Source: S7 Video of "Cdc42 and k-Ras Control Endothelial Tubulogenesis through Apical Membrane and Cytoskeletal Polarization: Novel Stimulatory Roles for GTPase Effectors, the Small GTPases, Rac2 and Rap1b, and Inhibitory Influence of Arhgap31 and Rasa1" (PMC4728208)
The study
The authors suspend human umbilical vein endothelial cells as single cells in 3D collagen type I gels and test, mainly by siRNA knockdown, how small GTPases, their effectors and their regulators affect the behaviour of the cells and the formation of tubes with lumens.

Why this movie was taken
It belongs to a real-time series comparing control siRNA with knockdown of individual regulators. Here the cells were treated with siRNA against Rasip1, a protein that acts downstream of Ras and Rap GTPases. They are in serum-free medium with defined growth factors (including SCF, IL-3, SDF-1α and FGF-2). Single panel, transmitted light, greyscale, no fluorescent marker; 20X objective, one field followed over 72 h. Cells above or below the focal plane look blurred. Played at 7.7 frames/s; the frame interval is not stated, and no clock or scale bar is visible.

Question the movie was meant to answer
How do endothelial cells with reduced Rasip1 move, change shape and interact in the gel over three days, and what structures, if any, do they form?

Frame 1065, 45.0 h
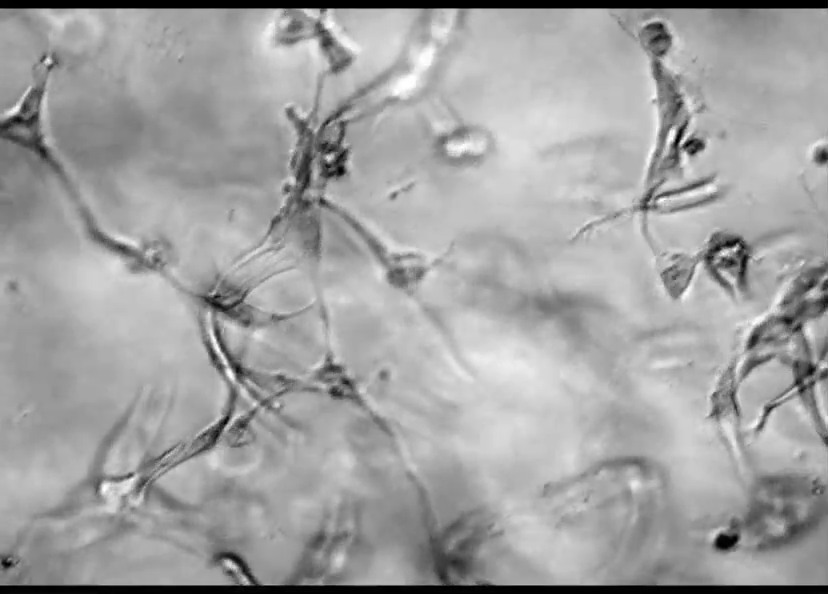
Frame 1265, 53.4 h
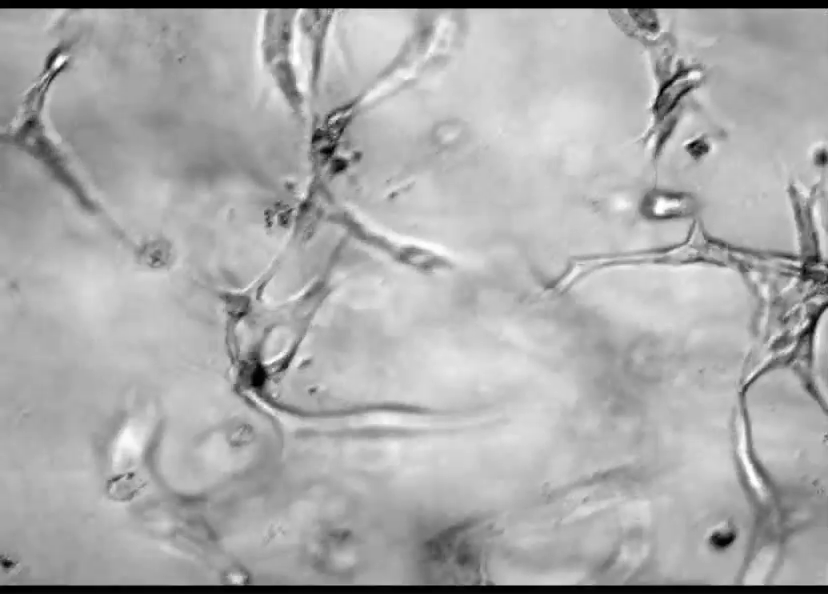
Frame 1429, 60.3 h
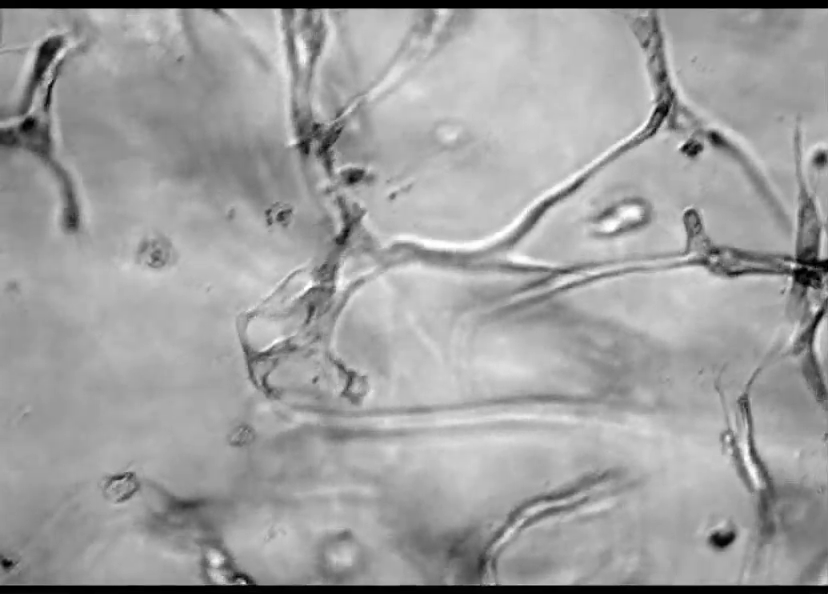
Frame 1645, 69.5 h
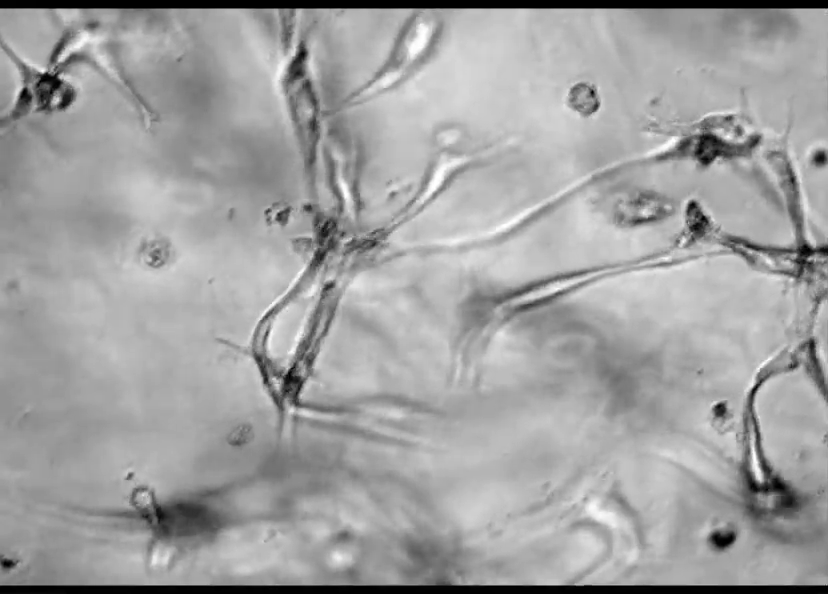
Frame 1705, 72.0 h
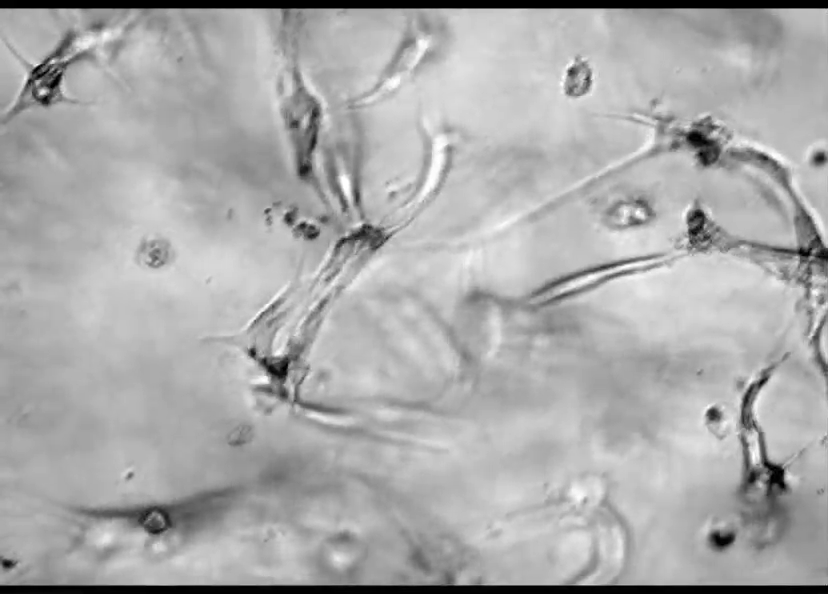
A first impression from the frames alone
A lens-shaped space opens along the central strand and persists to the end: split cord or widest lumen candidate. Seen: after the perforated sheet has drawn into one strand (about 63.8 h), two smooth, roughly parallel walls sharing both ends enclose an elongated clear space by 65.8 h. It is still present at 67.9, 69.5, 69.9 and 72.0 h, and by eye its width is a large fraction of a rounded cell. Note 15 said this confirmed remodelling around gel, but transmitted light cannot show that. Inference: either a side arm peeled off and trapped gel, or a cord split lengthwise, or these are the two walls of a flattened lumen. It is wider than the pale core treated as the only lasting lumen candidate. If it is gel, Rasip1-low cells convert cords into paired strands instead of hollowing them; if it is a lumen, the summary's 'no wide lumen' is too strong.

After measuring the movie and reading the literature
Cell arm closes a loop around gel
In this one event, the clear lens beside the central strand did not open inside it: a thin free cell arm curved over, met the strand and closed off a space that was already there, and similar closed spaces occur in a control movie.

Two things cannot be tested in this movie: whether arm and strand touch in depth, and what fills the space. Everything below is one event at one site.

The reader saw a lens-shaped clear space beside the central strand from about 65.8 h and asked whether a cord had split, an arm had trapped gel, or a lumen had opened. The space is real, but it was closed off, not opened. At 1429-1444 (60-61 h) a ring stood here. Its upper limb gave way at about 1447-1453, leaving a thin arm rising free from the lower dark node into the gel. From 1513 the arm's end bends towards the strand, meets a small bump on it at 1537-1543 (65 h), and by 1546-1552 forms one taut, kinked line. A constrained tracker finds the arm separate from the strand in 35 of 35 sampled frames before contact at three heights. The gap does not widen on closure: 43 px just before and 38 px just after at row 315, then 41-42 px for hours. It narrows late at the lower rows.

One measurement goes the other way. Near the contact, at row 300, the gap widened from 17-19 to 33 px by 1621, then varied. Pulling on arm and strand could do this; it was not tested. Drift is at most 1.3 px.

Gel or matrix-side fluid inside is an inference from the open bay. Brightness does not discriminate, and the texture test failed its controls. Overlap without contact keeps a small probability.

Enclosed spaces of similar look occur in 3 of 4 other movies by eye. In control S1, an arch over a strand encloses clear gel with a speckle that stays within a few pixels through 1681, beside a broad grey tube body with moving contents. Arhgap29 S6 forms and shrinks loops; Rap1b S13 does so briefly. Control S14 gave no clear case. Frequencies were not compared, so nothing here is attributed to Rasip1.

The paper does not describe the event. It reports collapsed lumen attempts in S7, and Rasip1 vessel area about half of control; its control photograph has clear holes between cords distinct from the arrowed lumens. 'No defined lumen' is not challenged. Loop closure by protrusions around an outside core is known in zebrafish (PMC10706262).

Verdict: an ordinary bridging event, most likely around gel. The reader's gel option was near; the arm rejoined rather than peeled.

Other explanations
1. Arm and strand overlap at different depths without contact. For: one focal plane. Against: taut kink and joint thickening after meeting. About 0.06.

2. Cord split lengthwise. For: end state has two walls sharing both ends; row 300 widened to 33 px after contact. Against: arm and strand are separate lines in 35 of 35 sampled frames before 1546 at three rows, and the arm is visibly free. About 0.02.

3. Two walls of a flattened lumen. For: smooth, clear, bounded; similar post-contact widening at row 300. Against: open to the gel field from about 1450 to 1540; one wall was a thin free process. About 0.02.

4. Side arm peeled off and trapped gel (reader's first option). Nearly right: the arm is the rim of an earlier ring freed at about 1447-1453, but it had no attachment at its upper end for about 90 frames and closed the space by rejoining. Counted with the best explanation for contents, not for direction.

5. Drift, focus or splice artefact. Against: checks. Under 0.01.

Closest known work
Nearest: PMC10706262 (opened, passages): zebrafish caudal vein plexus; filopodia embrace a future pillar core, small loops form before perfusion, meshes form mainly by sprouting. Same: protrusions close a loop around an outside core. Differs: in vivo, lumenised, confocal, no Rasip1 knockdown.

PMC8380458 (opened, passages): zebrafish rasip1 mutants; sprouts contact through filopodia in anastomosis; junction and apical defects in mutants. Same: Rasip1 and contact by protrusions. Differs: no gel-enclosing arm in the passages read.

PMC4507007 (opened, passages): lateral filopodia and contacts before lumen formation in coculture. Differs: DOCK4.

PMC11550478 (abstract only): Rasip1 in lumen initiation; different subject.

Left as new: only this single instance in Rasip1-siRNA cells, with ring opening and re-closing; nothing specific to Rasip1.

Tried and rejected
Automatic hole filling: outline closed in only some frames, areas jumped between about 50 and 3000 px; not used. Texture persistence: gap correlations -0.05 and -0.03, control gel patches -0.53 to 0.81; failed control. Brightness as a lumen test: open bay equally bright. First wall tracker: near noise at 1465, 1477, 1525 and caught inside the arm at row 330, 1645-1669; replaced by a check, which itself fails late (8 px) at rows 315 and 345. Earlier wording that the two lines 'never diverge' and that width simply falls after closure: withdrawn, because of row 300 and the 38-42 px plateau. Earlier reading of the arm as free from 1441: corrected to about 1450. Control speckle tracker: good to 1681, then jumped to an edge at 1693-1705.

